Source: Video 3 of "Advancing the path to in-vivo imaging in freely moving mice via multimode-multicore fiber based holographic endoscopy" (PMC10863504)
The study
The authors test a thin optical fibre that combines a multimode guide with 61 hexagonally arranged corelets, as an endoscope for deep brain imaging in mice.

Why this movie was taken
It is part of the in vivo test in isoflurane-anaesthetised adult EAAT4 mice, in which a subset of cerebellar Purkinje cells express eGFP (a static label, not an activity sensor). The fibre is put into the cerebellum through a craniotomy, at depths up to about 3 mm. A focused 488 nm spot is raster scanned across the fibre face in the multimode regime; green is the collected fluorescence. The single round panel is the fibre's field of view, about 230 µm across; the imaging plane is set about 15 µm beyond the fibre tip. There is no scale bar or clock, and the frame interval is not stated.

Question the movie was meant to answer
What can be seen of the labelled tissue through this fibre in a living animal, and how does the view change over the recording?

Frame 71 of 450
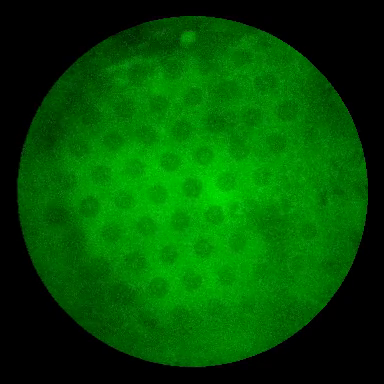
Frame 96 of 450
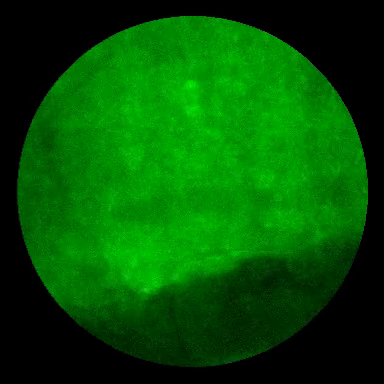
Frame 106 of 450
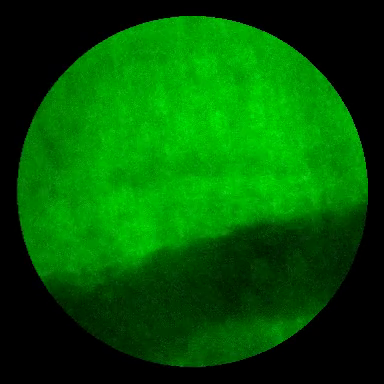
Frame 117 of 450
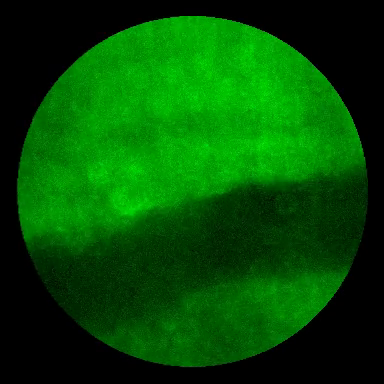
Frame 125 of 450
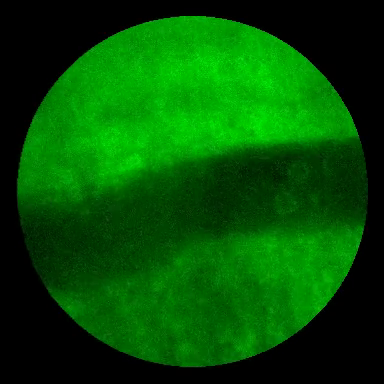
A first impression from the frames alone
Cortex translates sideways by more than a full field width, with no obvious outward flow. Seen: band margins, patches and compact spots cross the field largely in parallel, for a total of more than 400 µm against a field of about 230 µm. Established: tissue displaced by a straight axial advance should tend to spread outward from the tip, or simply change plane. Inference: the fibre may travel obliquely or slide along the surface or a cleft, or tissue may be diverted to one side of a tilted tip. This bears on whether the movie shows penetration at all, and on how much shear the labelled Purkinje tissue suffers.

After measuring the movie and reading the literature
Tissue slides sideways past a brain-imaging fibre
In one recording through a 0.28 mm fibre in a mouse cerebellum, the labelled tissue moved sideways about 0.57 mm in one steady direction, with a slight outward spread later on; why it slid could not be tested.

Why the tissue moves was not tested: stage log, facet angle, clock and histology are missing. What follows is about motion, in one movie.

The first reader saw labelled cerebellum cross the fibre's field by more than 400 µm with no obvious outward flow. The crossing is real. Between frames 41 and 331 the tissue moves up and slightly left in 58 of 58 windows; 57 usable ones sum to 572 µm, about 2.5 field widths. Kymographs and patch tracks show the same.

The second claim holds early and fails late. Before frame 186 there is no consistent spread: horizontal expansion is positive in 1 of 7 windows at 41-81 and vertical in 5 of 20 at 81-186. From 186 to 326 it is positive in 25 of 28 windows horizontally and 24 of 28 vertically. The effect is small, about 1-4 px per 10 frames at the field edge against about 23 px of translation. It survives reversing the frame order, leaving the fixed pattern in (10 of 10 starts), and tracking without an affine model. However, a stretch of Video 2 with no translation reads 1.1 and 1.6 px by the same test, so the smallest values are not secure.

At 326-362 the slide nearly stops and spread rises to about 13 px per 10 frames, centred near mid-field. That rests on 6 overlapping windows; longer-lag fits were poor and disagreed on size.

The drift contains 12 larger jumps of about 6 µm, but speed just before and after is similar, so tissue relaxation is not established.

Video 2, the only comparable movie, starts with nearly the same heading and the corelet lattice in the same place, then turns, so fixed tilt alone cannot explain both. Its early moves are uniform steps with rests, as an operator's lateral move would give.

My best inference, at 0.5, is stepwise approach or insertion with the flat facet meeting tissue obliquely; deliberate lateral positioning, at least early, gets 0.35. Pixels cannot decide penetration.

The paper already says tissue was displaced during insertion because the fibre is 280 µm wide and proposes an angled tip. Related endoscope work says straight-view facets displace the cells beneath them, and electrode insertion has been followed by optical flow. What is left is a measured distance, direction and late spread: useful for probe design, not new biology.

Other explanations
1) Commanded lateral positioning, at least in the early part. About 0.35. For: no consistent expansion before frame 186; Video 2's 12-14 px steps are uniform with full rest between; its direction turns. Against: later expansion, insertion label. Not excluded; may precede a true insertion in the same recording.

2) Fibre tip bending sideways. About 0.07. Against: paper says the fibre stays stationary after calibration in this regime. Not measured.

3) Breathing, pulse or slow brain drift. About 0.05. Paper notes heart and breathing motion artefacts; one-way motion in 58/58 windows with jumps does not fit oscillation. A slow drift cannot be wholly excluded without a clock.

4) Raster or registration artefact. About 0.03 for the translation. For the small expansion at 186-320 it is a larger risk (about 0.25, separately), given the static-control reading and window-to-window y scatter that could come from motion during a raster.

5) Sliding along the surface or a cleft without penetration: fits frames 41-185 and is not separable from rivals above by image alone.

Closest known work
Nearest: PMC10863504 (source, opened): same tissue displacement stated in words, not measured. Left as new: distance, direction and the late outward spread in one movie.

PMC10798506 (opened, keyword passages): straight-view facets deform and displace the cells below during vertical movement; simulation in its Fig. 2d (not viewed). Same mechanism; no measured one-sided slide in the passages.

PMC10076269 (opened, passages): straight-view fibre steps of 6 µm alter blood flow; tissue gliding round a side-view probe is compressed, so speed is estimated from image shift. Different view geometry.

PMC7011942 (opened, passages): optical flow during stepwise electrode insertion in mouse cortex, lateral displacement up to ~35 µm in some cases; viewed from outside after global registration.

PMC6249210 (opened, passages): live imaging during fibre penetration with a cone tip to reduce compression; no flow measurement found.

PMC8323825 (title/abstract only): force and dimpling at insertion.

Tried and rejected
A full-resolution registration run gave no output and was replaced at half resolution. Synthetic warps recovered edge divergence within about 0.4 px at full resolution; the half-resolution version was not separately validated. Forward/backward comparison removes same-sign bias only; the static stretch of Video 2 still read 1.1, 1.6 px per 10 frames, and 3, 4-5 against 1, 2 px per 20 frames with and without pattern removal. Step-and-relax is withdrawn as evidence because speeds before and after jumps are similar. The reversal at 351-380 and the jump near 411-413 were not used (low correlation, cause unknown).

